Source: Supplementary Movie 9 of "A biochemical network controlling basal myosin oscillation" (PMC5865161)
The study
The authors film the basal side of epithelial follicle cells in dissected, live-cultured Drosophila egg chambers, and use genetics, modelling and optogenetics to study how non-muscle myosin II (Myo-II) is regulated there.

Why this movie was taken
It is the control for an optogenetic experiment with LARIAT, a blue-light-induced trap designed to cluster GFP/YFP-tagged proteins. The cell here has no LARIAT (label "No LARIAT") but gets the same blue light (488 nm, used both for imaging and photoexcitation). Flw-YFP marks Flapwing, the catalytic subunit of myosin phosphatase; MyoII-mCherry marks the myosin regulatory light chain. Three panels show the same field: left, merge (Flw green, Myo-II red); middle, Flw alone in grey; right, Myo-II alone in grey. Confocal imaging at the basal plane, about 1 µm beneath the basal surface. One frame every 30 s, clock printed in minutes, 0' to 20'. Scale bar 5 µm.

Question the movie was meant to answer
Without LARIAT, what do the distribution and intensity of Flw and Myo-II do over time under blue light?

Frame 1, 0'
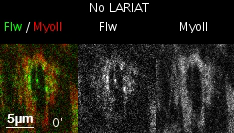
The system is the contractile basal cortex of follicle cells, the epithelium wrapped around the Drosophila egg chamber. Other work shows that parallel actin bundles here carry Myo-II, which assembles and contracts in pulses lasting several minutes, squeezing the chamber circumferentially so that it elongates. Rho1 and Rok promote phosphorylation of the myosin regulatory light chain, activating the motor; myosin phosphatase, with Flw as its catalytic subunit, removes that phosphate and lets Myo-II disassemble. Where Flw sits should therefore help set where and how long Myo-II stays active. LARIAT would trap Flw-YFP in clusters under blue light; without it, this cell tests whether illumination alone, through bleaching or photodamage, disturbs either protein.

At 0' Myo-II is already assembled on the basal cortex, in broad, roughly parallel bands that join in an arch around a Myo-II-poor centre. That void may be cortex lacking bundles, or membrane curving out of the focal plane. Flw partly overlaps these bands but is patchier, with its brightest spots along their inner edge and one inside the void. Flw is thus uneven before any prolonged exposure and without LARIAT, so spots alone cannot be read as light-induced clusters. One frame cannot tell whether Myo-II is rising or falling.

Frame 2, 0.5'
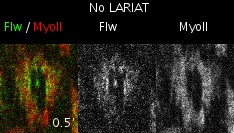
The cortex keeps its overall layout over these 30 s while Myo-II is redistributed within it. Myo-II looks denser along the two flanking bands, most clearly on the right flank and at that side's lower end, while the arch joining them at the top fades. Because gain and loss occur together a few micrometres apart, the likeliest cause is local assembly and disassembly of myosin filaments on the actin bundles, or bundles sliding under tension. Uniform bleaching would dim everything; a small focal shift across curved cortex could also contribute.

Flw stays where it was: along the inner edges of the bands and in the spot inside the void, with the left edge slightly weaker and the right edge more continuous. The persistent void spot is therefore a real structure rather than noise, but no new Flw clusters have formed. The Myo-II gain could be the start of a pulse, but one step cannot separate that from flicker.

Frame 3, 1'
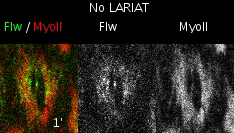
Myo-II is concentrating further onto the flanking bundles. The left band is now denser and more continuous, matching the right, while the arch between them and the diffuse signal outside the right shoulder keep thinning, so the two flanks read as separate, nearly parallel bands. The same trend over two steps makes flicker less likely and fits myosin filaments assembling on, or being drawn into, existing actin bundles, perhaps early in a pulse. Myo-II also rises in the patches at the right and upper-right borders of the field, presumably neighbouring cells. A small focal shift could sharpen all of these together, so a shared pulse is not established.

Flw has shifted modestly: its right inner edge is broken up again, so the continuity seen at 0.5' was transient, while the left flank brightens into a patch overlapping dense Myo-II. The void spot persists. Phosphatase and motor therefore overlap on that flank, without clear evidence that one is driving the other. Neither protein shows general dimming or progressive clustering after one minute of blue light.

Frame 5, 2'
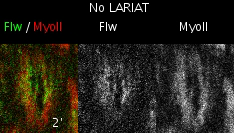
Myo-II on the basal cortex is now declining on both flanks, so 1' was the crest of a cell-wide rise that was already under way at 0'. Myo-II above background gained about a quarter by 1' and has lost it again by 2'. A rise and fall shared by the whole cell looks like the top of a pulse, although its start was not filmed. The right band thins as its outer shoulder fades, first at 1.5' and more clearly by 2', and the upper parts of both bands weaken most, while the lower right band and middle of the left stay comparatively dense. Myosin filaments are probably disassembling faster than they form on most of the bundles. The neighbour at the right border keeps strong Myo-II, so uniform bleaching is an incomplete explanation, although slight defocus may add to the dimming.

Flw redistributes: its left patch spreads out, the void spot becomes a fainter streak, and by 2' a streak sharpens along the inner edge of the thinning right band. Phosphatase there could help release Myo-II, but the shoulder began fading before that streak sharpened and lies outside it. Flw shows no progressive clustering.

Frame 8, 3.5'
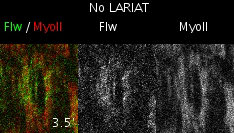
Myo-II is being rearranged among bundles rather than simply lost, so the decline seen at 2' was not the start of a general shutdown. On the upper right flank a second strand appears outside the original band by 3', and by 3.5' it dominates while the inner one fades, leaving a straighter band and a slightly wider Myo-II-poor centre there. The left band narrows as a faint parallel strand separates outside it. Probably myosin filaments assemble on some actin bundles while leaving neighbouring ones, although bundles sliding sideways or a small focal change could look similar. The right-hand neighbour brightens briefly at its upper end at 2.5', then weakens there, while Myo-II rises along the top border.

Flw on the right flank peaks as a compact streak around 3', then becomes less intense and extends upward beside the strengthened Myo-II. Phosphatase enrichment therefore does not simply mark where Myo-II disappears. The left patch and thin void streak persist, with no progressive clustering.

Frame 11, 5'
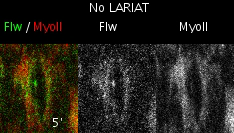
Myo-II assembly now shifts from one flank of the basal cortex to the other. At 4' Myo-II builds up briefly at the upper right shoulder, but by 4.5' that patch has dispersed and the right band stays weak. Meanwhile the upper left band fills outward from 4.5', becoming a broad, dense patch at 5', the strongest local gain so far. Myosin filaments are probably being recruited onto several neighbouring bundles there, perhaps through local Rho1–Rok activation; bundles drawn together by contraction could add to it. Bleaching cannot explain such a gain, and the right-hand neighbour also stays strong.

Flw on the left flank weakens until 4.5', then rises again at 5', both along the inner edge and within the new Myo-II patch, where it gains roughly a quarter above background as Myo-II gains about half. Phosphatase therefore comes up with this burst rather than being cleared for it, as if it were recruited to, or alongside, the assembling bundles. The void streak condenses into a bright spot at 4', fades at 4.5' and returns at 5'. A single, fluctuating spot is not progressive clustering, and shows Flw can concentrate without LARIAT.

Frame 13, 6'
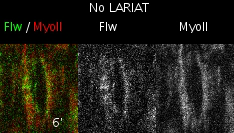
The broad Myo-II patch that built up on the upper left flank at 5' disassembles within a minute. Its outer part thins by 5.5', and by 6' only a narrow strand remains along the inner bundle, while the lower left band stays dense. So that gain was a short, local burst rather than the start of a whole-cell pulse. Myo-II holds on the right band, which becomes more continuous, and the Myo-II-poor centre widens a little, mainly where the patch has receded. The right-hand neighbour also dims, so some bleaching or a slight focal change may contribute, although both bands look sharper.

Flw, already rising in the left patch at 5', reaches its highest level there at 5.5', about half a minute after the Myo-II peak, then concentrates lower on the same flank by 6'. Phosphatase peaking as Myo-II falls fits dephosphorylation promoting disassembly, a delayed negative feedback, though one such sequence is weak evidence, and Flw also forms a continuous line on the right, where Myo-II persists. The void spot weakens to a streak, and Flw shows neither progressive clustering nor general loss.

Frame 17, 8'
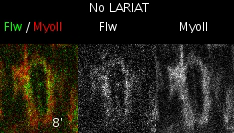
Myo-II assembles in a second local burst on the upper left flank, about three minutes after the one at 5' and in nearly the same place. From 6' to 7.5' both bands gradually thin and dim, then within 30 s a dense Myo-II patch spreads outward across neighbouring bundles. Its return suggests this cortex is repeatedly activated, perhaps by local Rho1–Rok signalling, and the recovery shows that the preceding dimming was not mainly bleaching or lasting photodamage. The arch also reappears and the right band broadens, so a wider Myo-II rise may be starting; a focal shift could contribute, but the right-hand neighbour does not brighten in parallel.

Flw condenses at mid-height on both flanks by 7.5', then spreads along the inner edges by 8', with weak signal reaching the new patch. Its strongest signal lies mostly beside and below the densest Myo-II, so phosphatase does not simply mirror assembly. The void spot brightens at 6.5' and is faint again by 8'; Flw clusters remain transient.

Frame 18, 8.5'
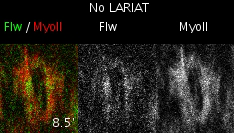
Myo-II assembly has spread from the upper left patch to both flanks, so the wider rise suspected at 8' is now under way. Within 30 s the right band gains a broad Myo-II sheet on its outer side, and its lower part becomes denser, while the left patch fills in downward. Unlike the one-sided burst at 5', this looks like the rising phase of a pulse, probably from Rho1–Rok activity spreading across the cortex and recruiting myosin filaments onto more bundles. The Myo-II-poor centre narrows, perhaps because contraction draws the flanks together, or because Myo-II assembles along their inner edges. The right-hand neighbour dims meanwhile, which argues against a general brightening, though a focal tilt could contribute.

Flw does not rise to match. It stays concentrated mid-height on the left inner edge, weakens along the lower right, and reaches the new right sheet only faintly. Myo-II can therefore build beside or beyond the phosphatase-rich zones, and Flw still shows no progressive clustering.

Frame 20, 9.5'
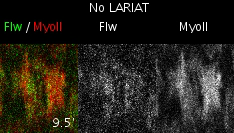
Myo-II activity moves across the basal cortex, and summed over the cell it crests at 9', having roughly doubled above background since 7.5'. This whole-cell crest comes about eight minutes after the one at 1', near the 6.6-minute period reported for such cells in other work [PMC4759631]. The right flank fills into a broad, dense sheet by 9' and holds at 9.5', when it is the strongest Myo-II region in the cell. The left patch, still dense at 9', then loses its outer part and leaves mainly the inner strand. The two flanks overlap but peak out of step, left first. Myosin filaments are probably being recruited across many parallel bundles on the right while disassembling on the left, as if Rho1–Rok activation had travelled or been triggered separately on each side. Opposite changes in one cell argue against bleaching, though a focal tilt could exaggerate the contrast.

Flw becomes more diffuse on the left, spreading into the outer zone from 9' as Myo-II thins there, which fits phosphatase aiding disassembly. On the right its clearest signal is a thin line along the sheet's inner edge, but Flw also rises by about a third over the outer sheet between 8.5' and 9.5', much less than Myo-II does. The sheet thus has a low ratio of phosphatase to motor, without being cleared of phosphatase. Flw still shows no progressive clustering.

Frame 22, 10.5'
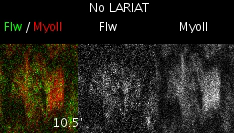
Myo-II activity is now confined mainly to the right flank. The sheet there stays dense through 10.5', two minutes after it first spread; the left bursts faded faster, within about a minute after 5' and within about two minutes after 8'. Its filaments become more evenly distributed: the bright upper outer edge fades, the lower inner tail shortens, and a compact block remains. Contraction may be packing the bundles together, or filaments at the margins may be disassembling first. The left band keeps losing Myo-II, its dense middle giving way to a diffuse haze with one thin upper strand, consistent with continued net disassembly there. The right-hand neighbour also dims, so slight bleaching or defocus may contribute.

Flw's mid-height concentration on the left disperses by 10.5' across the Myo-II-depleted flank and into the centre of the cell, while a small patch gathers on the sheet's inner edge. Over the sheet itself Flw stays at about its 9' level, so Myo-II persists there with phosphatase present; low phosphatase alone is not a sufficient explanation, and sustained Rok activity could be holding the balance. A Flw spot also brightens near the lower right border, within the enrichment that the neighbour has shown since 0'; whether it lasts is unknown.

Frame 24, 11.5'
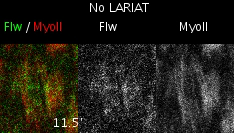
Myo-II on the right flank is now disassembling, ending a burst that lasted about two and a half to three minutes. The sheet dims throughout by 11', then loses its sharp outer edge, and by 11.5' Myo-II persists mainly along the inner and lower bundles. On the left, the diffuse haze clears to a slender strand, so the Myo-II-poor centre reappears, perhaps as the cortex relaxes. Meanwhile Myo-II rises in patches at the upper-right and lower-right borders, presumably neighbouring cells whose activity is out of phase. These gains make bleaching or general photodamage an inadequate explanation, though a focal tilt could contribute.

Flw brightens at mid-height on the sheet's inner edge by 11', then extends as a streak with more signal over the fading sheet. Its arrival fits phosphatase helping end the burst, but Myo-II survives best beside that streak, so the local match is imperfect. The lower-right Flw spot disperses as Myo-II rises there, so it was transient, not progressive clustering.

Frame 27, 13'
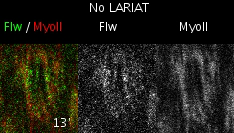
The right-flank burst finishes disassembling, and this cortex returns to a frame of narrow bundles around a Myo-II-poor centre. The sheet thins at 12' and is reduced by 12.5' to an inner strand and a faint outer patch. Myo-II then begins to recover elsewhere: the arch strengthens from 12.5' to 13', and the upper left band thickens where the earlier bursts arose, perhaps through renewed local Rho1–Rok activation. The gain is still modest. Between 12.5' and 13' the whole pattern moves upward in both channels, so losing the patch at the top border probably reflects tissue movement rather than disassembly.

Flw sharpens along both inner edges and in the void streak, most clearly at 12.5', when Myo-II is low; by 13' the left spots broaden into a patch. This timing fits phosphatase limiting myosin assembly, but Flw also condenses beside the persistent inner strands. Such condensation without LARIAT again looks transient, not progressive.

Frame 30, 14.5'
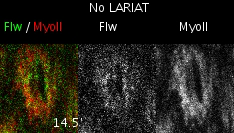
Myo-II assembles around most of the basal cortex in a new rise that begins low on the left flank. The lower left band thickens from 13.5' to 14'; by 14.5' dense Myo-II fills the lower end and continues up the left flank and, more weakly, the right, forming a nearly closed ring. Unlike the earlier bursts, which were strongest on the upper left or right flank, this one is strongest on the lower left, so activation is probably not tied to one fixed site. The Myo-II-poor centre narrows from about 2.7 to under 2 µm, mainly because weak Myo-II fills its left side; the two bands stay about 4 µm apart, so they are not seen to be drawn together. The right-hand neighbour fades meanwhile, so a general brightening is unlikely, though a focal tilt remains possible.

Flw's bright spots on the left edge and in the void at 13.5' disperse by 14', but averaged over the middle of the left flank Flw rises together with Myo-II, and bright spots are back there by 14.5', with a thin streak on the right inner edge. Phosphatase and motor thus increase side by side on that flank. The dense lower end has little Flw, but it had just as little while it was depleted of Myo-II, so low phosphatase does not explain when assembly starts there. Flw is still not clustering progressively.

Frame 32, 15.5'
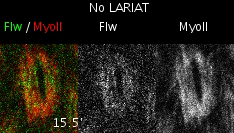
The new Myo-II rise matures into the most complete ring seen in this cell so far, although its total is no higher than at 9', about six minutes earlier. By 15' Myo-II closes the arch and fills the left flank inward, forming a continuous ring around a narrow slit; by 15.5' the lower end and lower right flank become a broad, dense sheet. The upper left outer edge and the top of the arch already thin, so activity remains weighted toward the lower end. Myosin filaments are probably being recruited onto most of the parallel bundles at once, as in a whole-cell pulse. The slit narrows mainly by infilling, so contraction is not shown. A pulse as large as the earlier ones after 15 minutes of blue light argues against lasting photodamage or severe bleaching.

Flw rises modestly with this pulse where the two proteins meet, on the middle of the left flank, where it is at its highest since before 10' even as its bright spots spread out. Elsewhere it changes little: the right inner streak disperses, and the dense lower sheet, always low in Flw, gains only slightly. Phosphatase therefore neither leaves the cortex for assembly nor matches it everywhere, and Flw is becoming more diffuse, not clustered.

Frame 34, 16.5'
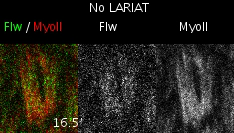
The Myo-II rise has passed its peak and starts to disassemble, beginning at the upper end. By 16' the arch opens and the upper left flank thins to a narrow strand, while the lower sheet holds. By 16.5' the right flank and lower end also dim, and Myo-II remains densest on the lower left. Myosin filaments are probably leaving most bundles faster than they are replaced, with the region activated first retained longest. The Myo-II-poor slit, now only about 1.3 µm wide, loses contrast as weak Myo-II enters from its left side, so it again narrows by infilling rather than demonstrable contraction. The right-hand neighbour dims slightly too, so slight defocus or bleaching may contribute.

Flw gathers briefly on the upper right flank at 16', then by 16.5' forms a short streak lower on the inner edge and spreads through the left flank, with a slight gain in the formerly Flw-poor lower sheet. This fits phosphatase promoting disassembly, but the upper Myo-II loss came first and Flw overlaps the surviving lower left Myo-II. In the right-hand neighbour Flw stays enriched near the lower right border, as it has since 0', and there is no progressive clustering in this cell.

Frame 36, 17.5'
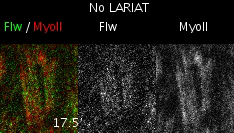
Myo-II keeps disassembling over most of this basal cortex, and the pulse that peaked near 15.5' is now largely spent, about three minutes after its ring formed. The lower sheet, the last region to stay dense, dims by 17' and by 17.5' is a diffuse haze edged by the narrow outer left strand. The Myo-II-poor slit lengthens downward between the thinning flanks but stays narrow, less than half its width before the pulse, because weak Myo-II remains along its left side. Loss is not uniform: the right side of the arch condenses into a bright Myo-II spot by 17.5', and a strand strengthens at the left border, presumably in a neighbour. These gains make bleaching or general defocus an inadequate explanation and suggest separate local recruitment, perhaps through Rho1–Rok.

Flw gathers into a mottled patch on the right inner edge at 17', then disperses into a faint streak by 17.5', leaving a small spot on the left flank. Summed over the cell, Flw above background drops by about a sixth in this minute, most clearly on the upper left, while the neighbour's Flw does not change, so bleaching is unlikely to be the cause; some phosphatase may leave the cortex, or it may move out of focus. The lower sheet empties without matching Flw enrichment. The right patch lasted under a minute, so Flw again shows no sustained clustering.

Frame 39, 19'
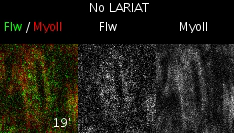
Myo-II assembly moves along the upper cortex and then back to the upper left flank, while the lower sheet keeps losing Myo-II after the last pulse. The arch spot spreads by 18' into a cap continuous with the right band, then fades by 19' as that band thins to a narrow strand. From 18.5', weak Myo-II extends outward from the upper left band, and by 19' it forms a broad patch ending in an oblique outer strand. This is near the site of the earlier left bursts, so local reactivation, probably through Rho1–Rok, is plausible, although the outer strand may belong to a neighbour. The gain is small, and summed over the cell Myo-II is still falling, close to the low level it had at 7.5'. The right-hand neighbour also gains Myo-II, arguing against bleaching as the main cause of dimming here.

Flw stays diffuse over the left flank, with changing bright spots and a thin right inner streak. In the right-hand neighbour, the Flw enrichment present since 0' persists as Myo-II rises, so phosphatase does not exclude assembly there, and lasting local enrichment can occur without LARIAT.

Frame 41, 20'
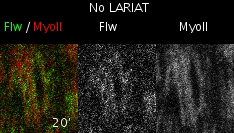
Myo-II spreads weakly from the upper left patch down the left flank, so the reactivation seen at 19' continues, but it is not yet a whole-cell rise. By 19.5' Myo-II fills inward toward the slit, and by 20' a broad, faint sheet runs down the flank and meets the right band at the lower end, which had been fading since 16.5'. Summed over the cell, Myo-II has only just turned upward from the low between pulses. The arch opens and the right band stays thin, so myosin filaments are probably recruited on one side while remaining sparse on the other, as in earlier bursts. The right-hand neighbour's Myo-II block dims while the upper-right border brightens, arguing against a uniform focal or bleaching effect.

Flw loses its bright left spot by 19.5', remains mottled on the left, and gathers modestly on the right inner edge by 20'. Over the whole cell it is now about a fifth to a third weaker above background than at the start, mainly because its mid-height concentrations have gone. Its enrichment in the neighbour persists undimmed, so bleaching alone does not account for this; dispersal, release from the cortex or a focal change could. After 20 minutes of blue light without LARIAT, Myo-II still assembles and disassembles locally, and Flw redistributes without progressive clustering. Illumination alone therefore does not abolish these dynamics, though one cell cannot exclude subtler effects.

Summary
In follicle cells, parallel basal actin bundles carry Myo-II. Rho1–Rok activates Myo-II by phosphorylation, and myosin phosphatase, containing Flw, reverses this. This balance lets motor filaments assemble and disassemble repeatedly; other work reports a period near 6.6 minutes [PMC4759631].

Here, Myo-II summed over the cell crests three times, at about 1', 9' and 15'–15.5', and falls to about half of each later crest's level above background between them. This is a 6–8 minute rhythm that fits the published period. Each pulse is spatially uneven. A short burst fills the upper left flank at 5', between pulses. The second pulse starts there at 8' and moves to a broad right sheet, densest at 9'–10.5' and lost by about 12.5'. The third starts low on the left, forms a nearly complete ring and disassembles by 17.5'. The left flank begins to fill again, weakly, at 19'–20'. The central slit narrows from about 2.7 to 1.3 µm from 14.5' onward by infilling, while the bands stay about 4 µm apart, so contraction itself is not demonstrated. Flw rises and falls modestly with Myo-II, and on the right flank half a minute to a minute later.

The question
Without LARIAT, blue light does not drive Flw into lasting, growing clusters. Distinct Flw spots become fewer, from about five at the start to one or none at the end. In the study's LARIAT movie (Supplementary Movie 10), they increase from one to about ten within 10' and keep increasing. Flw intensity above background falls by a fifth to a third over 20', while Flw in the right-hand neighbour does not fall, so bleaching is not a sufficient explanation. Myo-II intensity cycles without progressive rise or collapse: the pulses at 9' and 15.5' are at least as high as the one at 1'. The movie answers clearly for pattern and for the persistence of pulsing, but only partly for intensity, because one cell is shown without an unilluminated comparison. Small focal shifts also remain possible.

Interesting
First, the whole-cell rhythm is fairly regular but its starting site changes: upper left then right at 8'–9.5', lower left at 14'. Activation may travel or arise at separate sites. Confidence is moderate; a Rho1 or Rok sensor imaged with Myo-II in thin z-stacks would separate signalling from focal tilt.

Second, phosphatase is not excluded from assembling Myo-II. Flw rises with the left burst at 5', over the right sheet at 9.5'–11.5' and on the left at 14'–15.5', though proportionally much less than Myo-II. The lower end is low in Flw whether or not Myo-II is there. Flw recruited with or just after Myo-II could act as delayed negative feedback. Confidence is low to moderate, from one cell; cross-correlation over many cells and local phosphatase perturbation would test this.

Third, one Flw spot within the Myo-II-poor centre fluctuates near the same place, clearly until 5.5', and is lost later. It could be a vesicle, membrane fold or phosphatase assembly. Its presence is fairly certain but its identity is not; membrane, endosome and Mbs (myosin-binding subunit) markers would help.

